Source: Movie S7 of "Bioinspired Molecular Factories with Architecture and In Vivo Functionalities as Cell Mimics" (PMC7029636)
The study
The authors load human HepG2 liver carcinoma cells with artificial cargo, then add a vesiculation buffer that makes the plasma membrane bud off as giant plasma membrane vesicles. They test whether cargo present in the donor cells passes into these vesicles.

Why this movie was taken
Donor cells were incubated before vesiculation with polymersomes (synthetic polymer vesicles, under 0.2 µm across) at different concentrations; the paper gives a range of 0.5–3 mg per mL. Red is sulforhodamine B, the dye enclosed in the polymersomes. Green is listed as Chol-PEG5000-FITC, a fluorescent cholesterol-polymer that anchors in membranes. Confocal microscopy, red and green overlaid in one panel. Scale bar 8 µm. The first and last frames show different views, so the file may join several clips; no concentration is printed in those frames, and the order is not known. The frame interval is not given.

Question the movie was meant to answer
Where is the red signal relative to the green-outlined vesicles, how does it behave over time, and does it differ between polymersome concentrations?

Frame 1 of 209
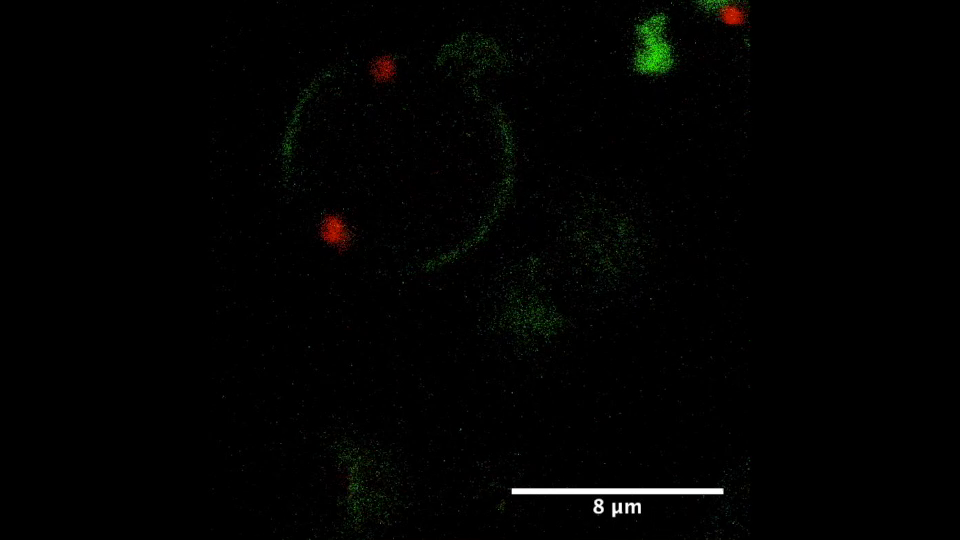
Giant plasma membrane vesicles are blebs that detach from a cell's surface. In other work, vesiculation chemicals are thought to loosen the membrane from its cytoskeleton, and internal pressure inflates it into a sphere that pinches off with cytoplasm but no fully assembled cytoskeleton [PMC10934252]. Here the HepG2 donors first met polymersomes, which cells probably take up by endocytosis, so cargo must reach the budding cytoplasm, free or still inside endosomes, to be inherited. The experiment asks whether it does, and whether dose matters.

One vesicle, about 8.4 µm across, is outlined by its membrane marker, listed as Chol-PEG-FITC, though the rim is broken, perhaps from uneven labelling or weak signal. A small cap of labelled membrane sits against its shoulder, perhaps a tiny adjoining vesicle. Two sulforhodamine B spots lie about 0.6–0.7 µm inside the circle its arcs imply, both beside gaps in the rim, so enclosure is likely but unproven; attachment to the outside remains possible. The spots are about 0.7–0.9 µm wide at half height, too large for single polymersomes even with optical blur, suggesting clusters or packed endosomes, unless motion smears them. The rest of the lumen is dark, so no appreciable dye has leaked into it. A third spot adjoins brightly labelled membrane outside, perhaps debris or smaller vesicles. Whether the cargo moves freely or is tethered needs later frames.

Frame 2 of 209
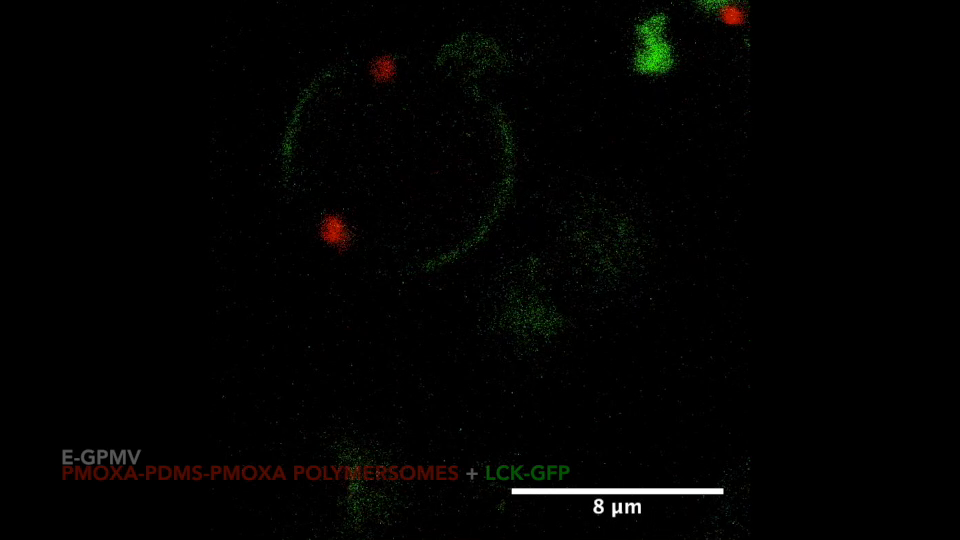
Nothing can be said yet about cargo movement: the vesicle, its sulforhodamine B spots and even the background speckle are unchanged, so this is probably the same image held while a caption appears, and the spots' stillness is not evidence of tethering.

The caption does change the biology. It names the membrane marker here as LCK-GFP, although the listing for this movie number gives Chol-PEG-FITC. Some of the paper's neighbouring clips run one number ahead of their descriptions, so this may be the GFP-Lck clip of vesicles stored for seven days at room temperature rather than the concentration series; that is a guess from captions. Lck is a kinase known to anchor to the plasma membrane's inner leaflet through fatty acyl chains. If the HepG2 donors expressed the fusion, the rim is a donor-made protein carried along as the membrane budded, rather than a dye inserted from outside. The gaps in the rim could then reflect low or uneven LCK-GFP, perhaps sorting into membrane domains, or merely weak signal. The caption also identifies the polymersomes as PMOXA-PDMS-PMOXA, but it does not settle whether the spots are enclosed.

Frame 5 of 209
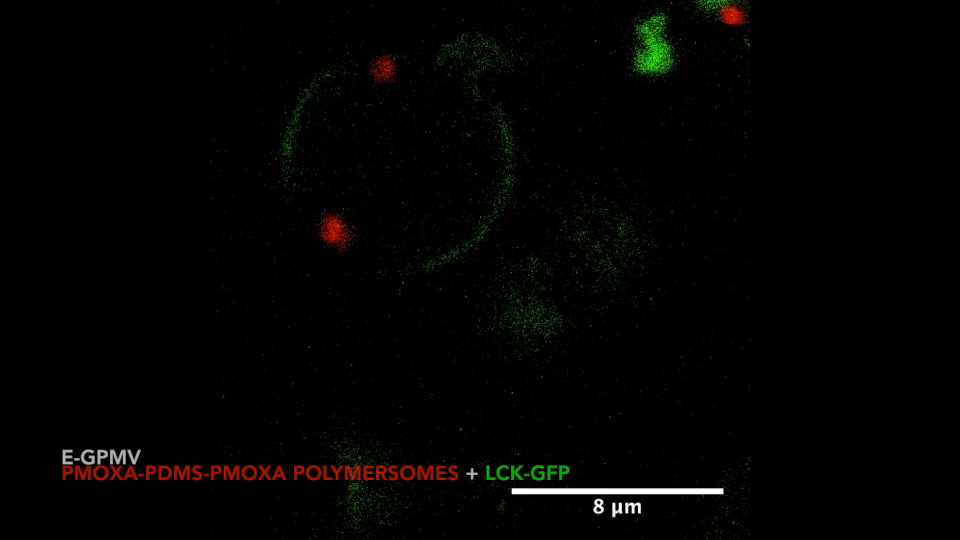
The vesicle and its cargo show no change over this interval: the LCK-GFP arcs, the sulforhodamine B spots and the background noise all repeat exactly while the caption brightens. Noise should differ between separate scans, so this is still one held image, and neither free diffusion nor tethering of the polymersome clusters has been tested yet.

When live frames begin, the comparison should be telling. A free particle about 1 µm across would wander roughly a micron within a second or so in a watery lumen, and more slowly in crowded cytoplasm. Enclosed cargo should turn back at the membrane, whereas cargo stuck to the vesicle should move only with the rim. The caption's "E-GPMV" probably denotes a vesicle carrying cargo from its donor cell, but that is the authors' label and does not itself show that these spots are inside.

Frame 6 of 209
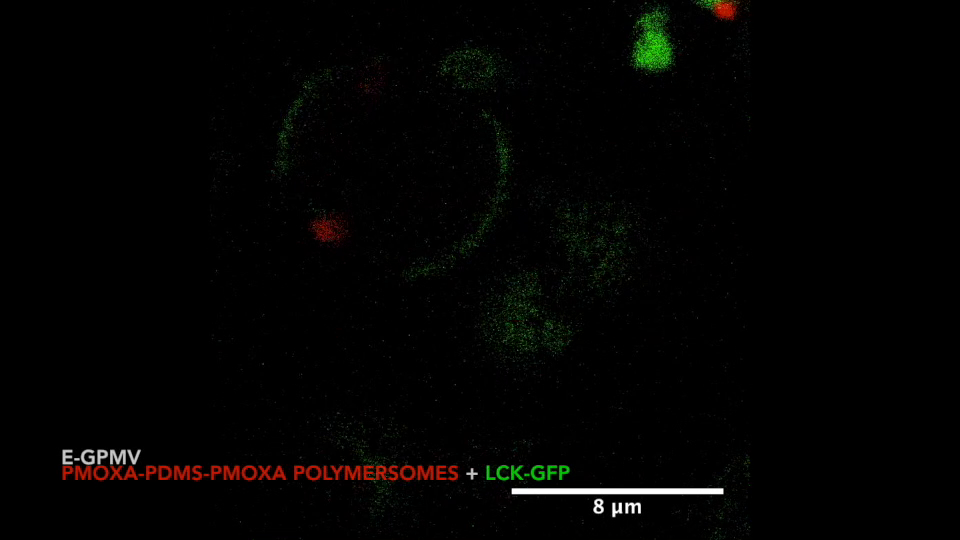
The polymersome cargo is now moving: fresh noise shows this is a new scan, so the held image has ended. The upper sulforhodamine B cluster has almost vanished, leaving a faint trace about 0.7 µm away relative to the vesicle and slightly deeper inside it. Bleaching or dye release is unlikely, because the spot outside stays bright and the lumen stays dark. The cluster has more likely wandered out of the thin optical section, as a particle driven by thermal motion would.

The lower cluster dims by about half and shifts only about 0.3 µm, as the LCK-GFP rim does. Drift of the whole vesicle could explain that step, so this cluster may be attached to the membrane or simply have moved little. Both clusters dim, which a slight tilt or focus change could cause, but by different amounts and with different steps, which argues against both being fixed to one rigid structure. One step cannot prove enclosure. The LCK-GFP cap at the vesicle's shoulder stays in place beside the end of the arc, perhaps a small vesicle resting against the membrane.

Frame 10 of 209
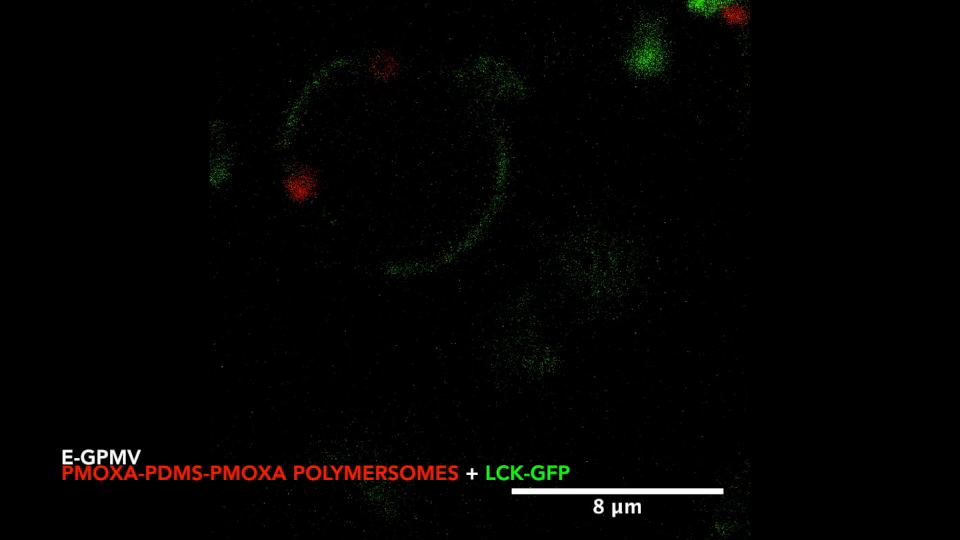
The lower polymersome cluster has now moved about 2 µm, while the LCK-GFP rim has shifted far less, so drift of the whole vesicle cannot explain it. This weakens my earlier suggestion that the cluster is firmly fixed to the membrane. It travels about 30° around the rim's curve, with its centre staying roughly 0.5–0.7 µm inside. That fits a particle wandering within the lumen close to the inner face, or one loosely held and sliding along it. The ends of the LCK-GFP arcs shift about 10° in the same rotational direction, so vesicle rotation may contribute, though too little to account for the full step.

The upper cluster brightens again and moves about 0.9 µm relative to the vesicle, outward and around, supporting a return to focus rather than bleaching or dye loss. Both clusters remain within the rim's implied outline and the lumen stays dark, which favours enclosure of intact cargo without proving it. This is a single new scan, and neighbouring LCK-GFP bodies also shift or fade, so flow or focus drift may contribute.

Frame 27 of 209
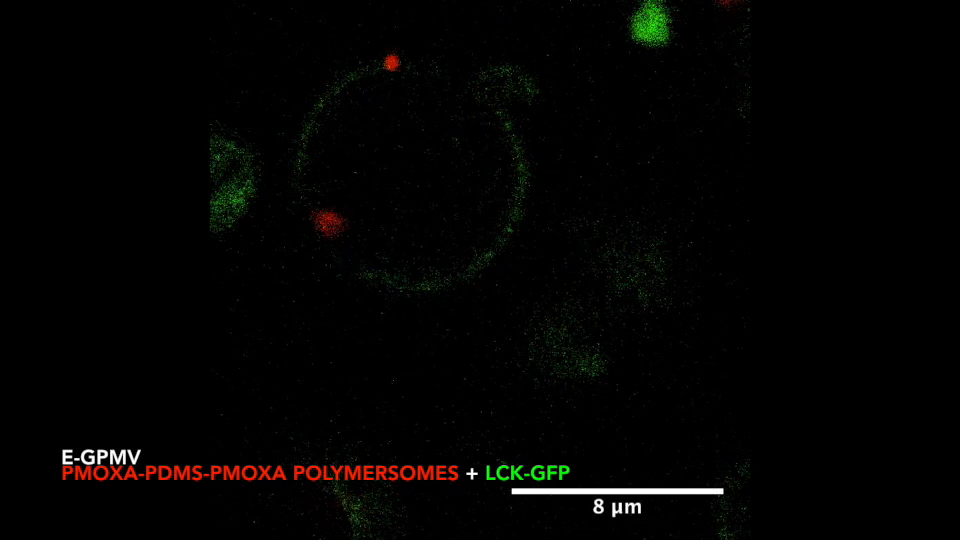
The polymersome clusters behave like cargo held at or close to the membrane rather than roaming the lumen. The vesicle drifts about 0.8 µm, probably in a slow flow since neighbouring bodies move too, and both clusters travel with it. The upper cluster sharpens to about 0.6 µm and now lies on the line of the LCK-GFP arc. The lower one first reaches the rim as a bright spot with a dimmer tail, which persists over more than one scan and so may be two adjoining particles, then appears about 0.7 µm inside again.

Both clusters look compact and bright at the rim but broader and dimmer when inside it. That is what particles on a curved membrane would show as they slip above or below focus, so I gave too much weight to their inward position as evidence of enclosure. They could be bound to either face, or confined just beneath it. Neither visibly crosses the central lumen, which stays dark, so there is still no appreciable dye leakage.

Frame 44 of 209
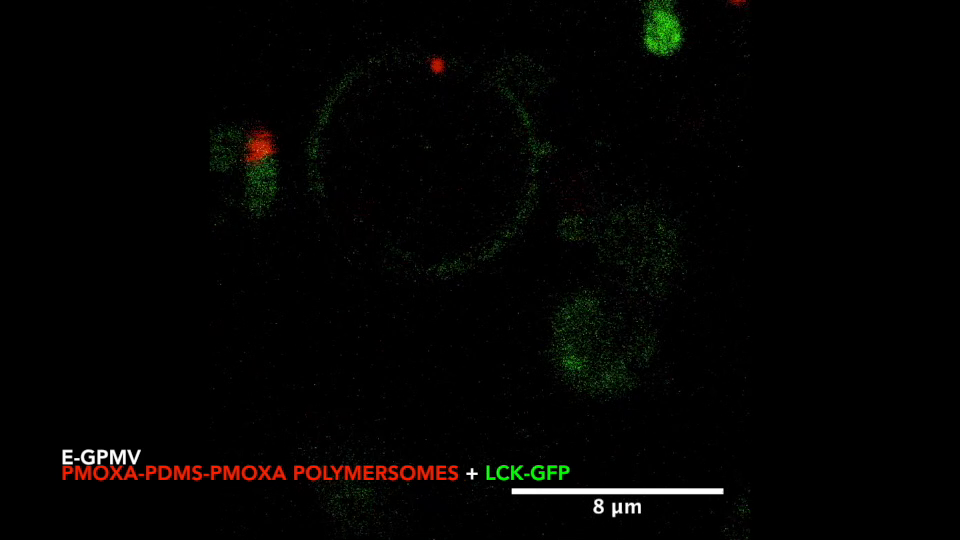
The upper polymersome cluster now looks more like cargo moving within the vesicle, near its inner face. It travels roughly 1.3 µm around the vesicle relative to its centre, alternating between the LCK-GFP rim and a position about 0.5 µm inside it. It stays compact and bright when inside, so my earlier reading that inward positions reflect defocus on a curved membrane does not fit this cluster. Loose tethering remains possible, and rotation could add to the sideways movement.

The lower cluster drops out, leaving only a faint inner trace, probably because it left the optical section. The upper LCK-GFP gap, where the upper cluster sits, nearly closes and then reopens in the same sector, while a second gap across the vesicle persists. Tilt or focus can therefore change how wide a gap looks, but a lasting LCK-GFP-poor patch is not excluded. A short LCK-GFP spur now stands out from the vesicle's side, perhaps a membrane tubule or tiny attached vesicle.

Sulforhodamine B also appears against a neighbouring LCK-GFP body, with ragged edges suggesting motion during the scan. It is probably separate cargo, attached there or merely overlapping; no crossing of the vesicle membrane is visible.

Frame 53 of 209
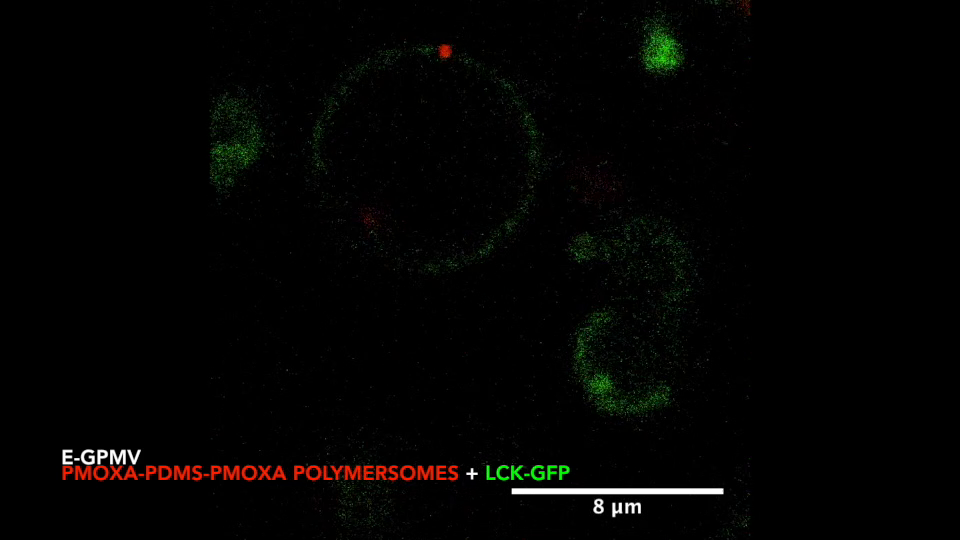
The upper polymersome cluster moves outward until it meets the vesicle membrane, going from about 0.5 µm inside the LCK-GFP rim to 0.3 µm and then onto its line over two new scans. It barely moves around the circumference and stays compact and bright, so it behaves like a particle jiggling beside the inner face, perhaps weakly tethered. It is not seen beyond the rim, though contact alone cannot say which face it touches.

A dim, diffuse sulforhodamine B spot reappears about 1 µm inside the opposite rim. This is probably the lower cluster returning near the focal plane, which would mean it had not been lost; a different particle is possible.

The neighbouring body loses its sulforhodamine B signal as it shifts and changes outline, so that cargo was only overlapping, or turned out of the section. Two other LCK-GFP bodies now show crescent edges around dimmer interiors, suggesting vesicles or folded membrane drifting and tilting through focus. Faint sulforhodamine B outside the vesicle is probably separate, with no escape visible.

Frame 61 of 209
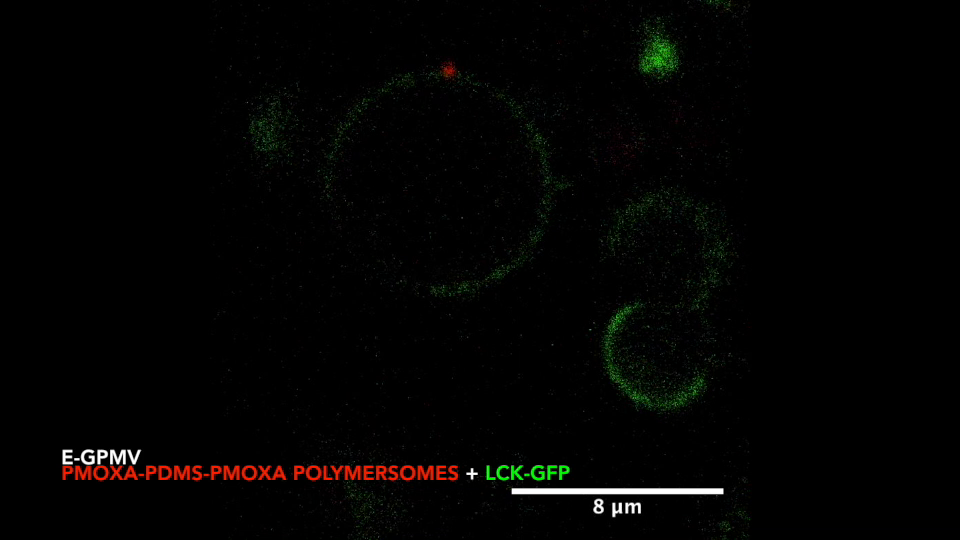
The upper polymersome cluster travels with the vesicle, so it is probably held against the membrane, though not rigidly. While the vesicle drifts about 1 µm, the cluster keeps to the same part of the rim, lying roughly 0.2 µm inside the LCK-GFP line in one scan and then on it or marginally outside. A freely diffusing particle would rarely stay so close. This strengthens loose binding or crowding at the surface, but still does not settle which face.

The lower cluster slides about 1 µm around, still about 1 µm inside the rim, dims, then is lost, probably by leaving the optical section. No dye fills the lumen, so nothing points to a burst.

The two neighbouring bodies now resolve into adjoining vesicles with thin, incomplete LCK-GFP rims, favouring hollow vesicles over folded membrane. The short LCK-GFP spur on our vesicle's side is sharp again after fading for two scans. Its return a few degrees further around suggests a lasting membrane tubule or tiny attached vesicle rather than a chance contact.

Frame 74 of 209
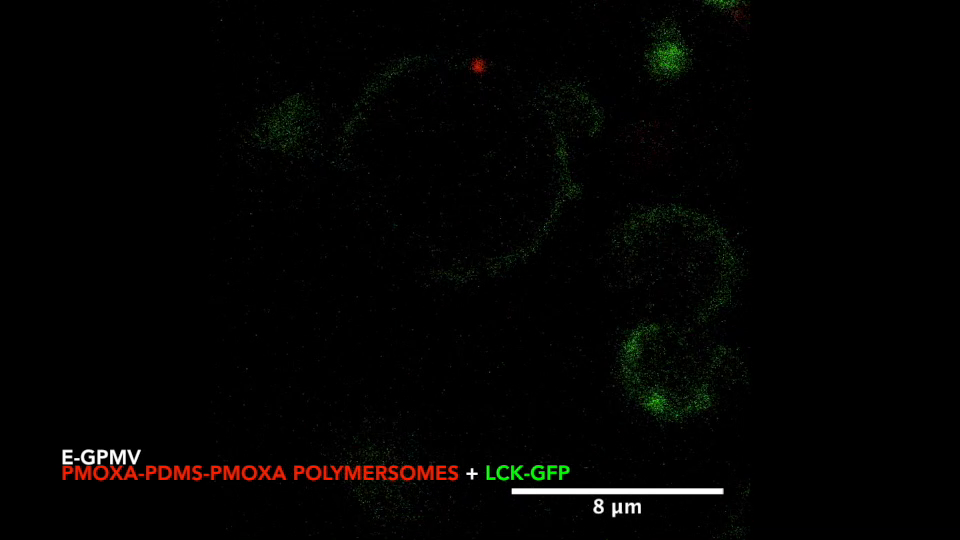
The upper polymersome cluster and the short LCK-GFP spur turn together, as if the vesicle were slowly rotating with its cargo held near the membrane. Over three new scans both move roughly 8–10° around the rim in the same direction, keeping about 6 µm apart. This fits a loose tether better than free sliding, although estimating the vesicle's centre from a broken rim adds uncertainty. The cluster leaves the LCK-GFP line and stays compact about 0.3–0.4 µm inside it, modestly strengthening the case for cargo at the inner face.

The spur persists in every scan, so it is probably a tubule or a tiny vesicle attached to the rim. The LCK-GFP cap at the vesicle's shoulder, hazy for a while, sharpens into a curved outline. It has kept roughly 45° from the cluster since the start while both moved around, so it is more likely a small vesicle stuck to this membrane and turning with it than a new bud. A bright LCK-GFP patch in the lower neighbour appears, vanishes and returns, suggesting internal or overlapping membrane crossing focus. The lower cluster stays out of view, and no dye fills the lumen.

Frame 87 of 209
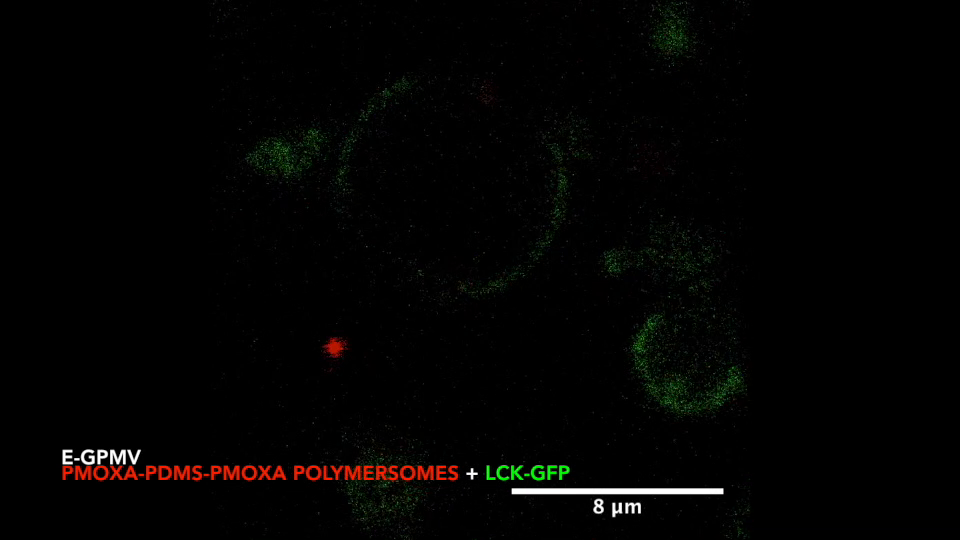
The upper polymersome cluster still turns with its vesicle, but it has mostly slipped out of focus. It disappears in one scan, then returns in two as a dim spot about 0.2–0.7 µm inside the LCK-GFP rim, roughly 10° further around. The end of the neighbouring LCK-GFP arc and the cap at the vesicle's shoulder advance by a similar angle, so rotation of the whole vesicle explains the shift. The return argues against dye loss or escape, and fits cargo loosely held near the membrane, moving or tilting with it.

A compact, bright sulforhodamine B cluster appears in the latest scan, about 3.4 µm outside the rim. It is probably free cargo carried into the optical section, its streaked edge suggesting motion during scanning. It could be the missing lower cluster, but no membrane crossing is visible. Polymersome clusters outside vesicles keep external attachment plausible for those at the rim.

The spur fades in the latest scan and the cap dims but persists, while the upper neighbour loses its clear rim, leaving haze and a knob. Tilting or axial drift explains this more simply than membrane remodelling, so the spur's identity stays open.

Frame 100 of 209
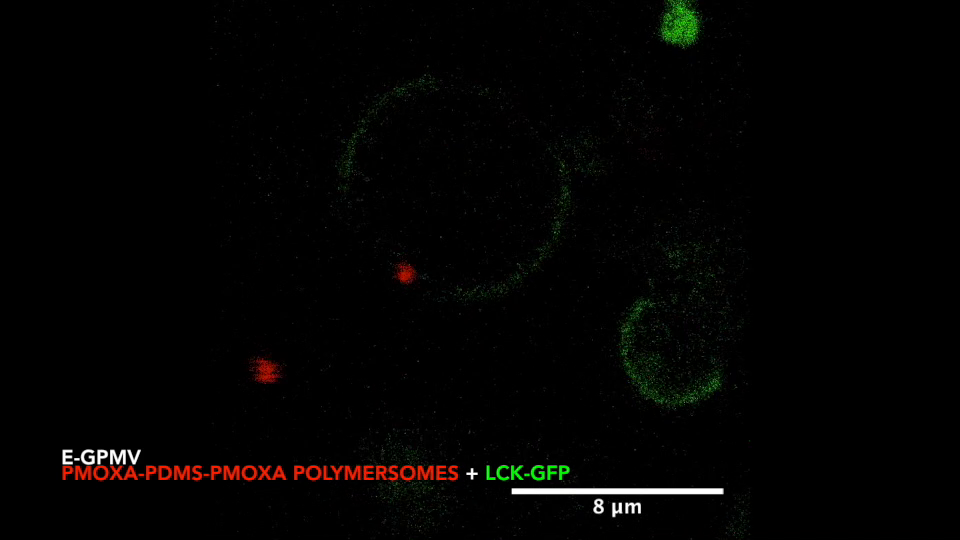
The vesicle now holds two polymersome clusters close to its membrane while free cargo outside moves far more. A diffuse sulforhodamine B trace beside the lower rim sharpens into a compact spot, then ends about 0.5 µm inside the rim's implied line, next to an LCK-GFP gap. It is probably the lost lower cluster returning to focus. Because the outside cluster is visible in the same scans, my suggestion that this was the missing one now looks less likely.

If it is a single particle, the outside cluster jumps roughly 5, 3 and 2 µm in changing directions, consistent with diffusion or local flow. The lower cluster takes steps of about 0.9 µm along the rim, so something confines or tethers it.

The upper cluster reappears about 20° around before fading again. Both clusters and the LCK-GFP arc ends shift in the same sense, supporting slow vesicle rotation, though the cargo may also slide. A compact spot inside the rim favours the inner face, without proving it.

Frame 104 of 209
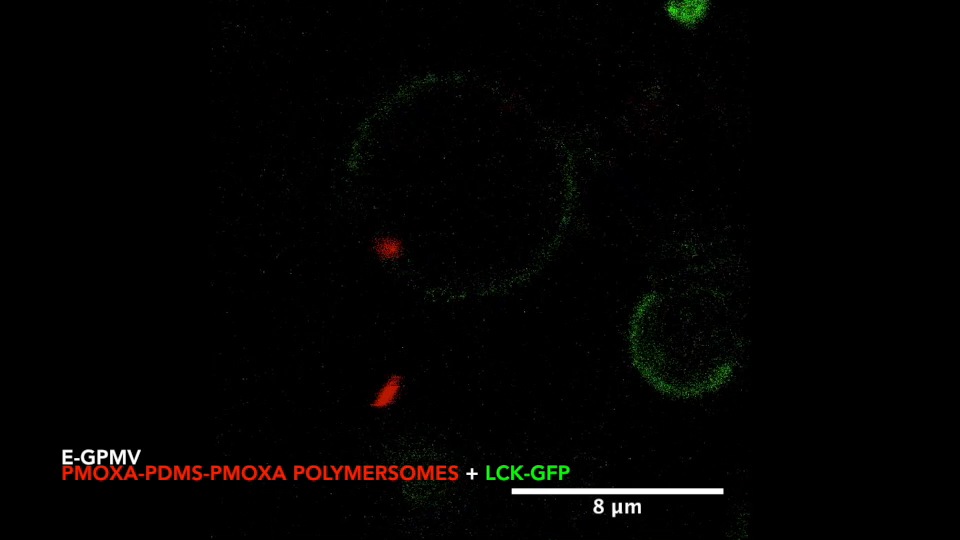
The vesicle and its membrane-adjacent polymersome cargo appear to be turning together, but the cargo also slips. In the one new scan, the lower cluster moves about 1.2 µm, or roughly 20°, around the rim, while the LCK-GFP arc ends shift only about 10° in the same direction. Rotation may therefore supply about half the step, the rest being sliding or loose-tether movement. The cluster stays about 0.5 µm inside, with faint LCK-GFP beginning just outside it, which again favours the inner face.

The outside cluster, if a single particle, jumps about 4.7 µm while the vesicle and its neighbours drift only 0.3–0.6 µm, so shared drift cannot carry it. Its slanted streak indicates movement during the scan and, if lines were recorded from top to bottom, a direction opposite to its net jump, which suits diffusion or eddying better than steady flow.

A very faint sulforhodamine B trace inside the upper rim may be the other cluster, out of focus.

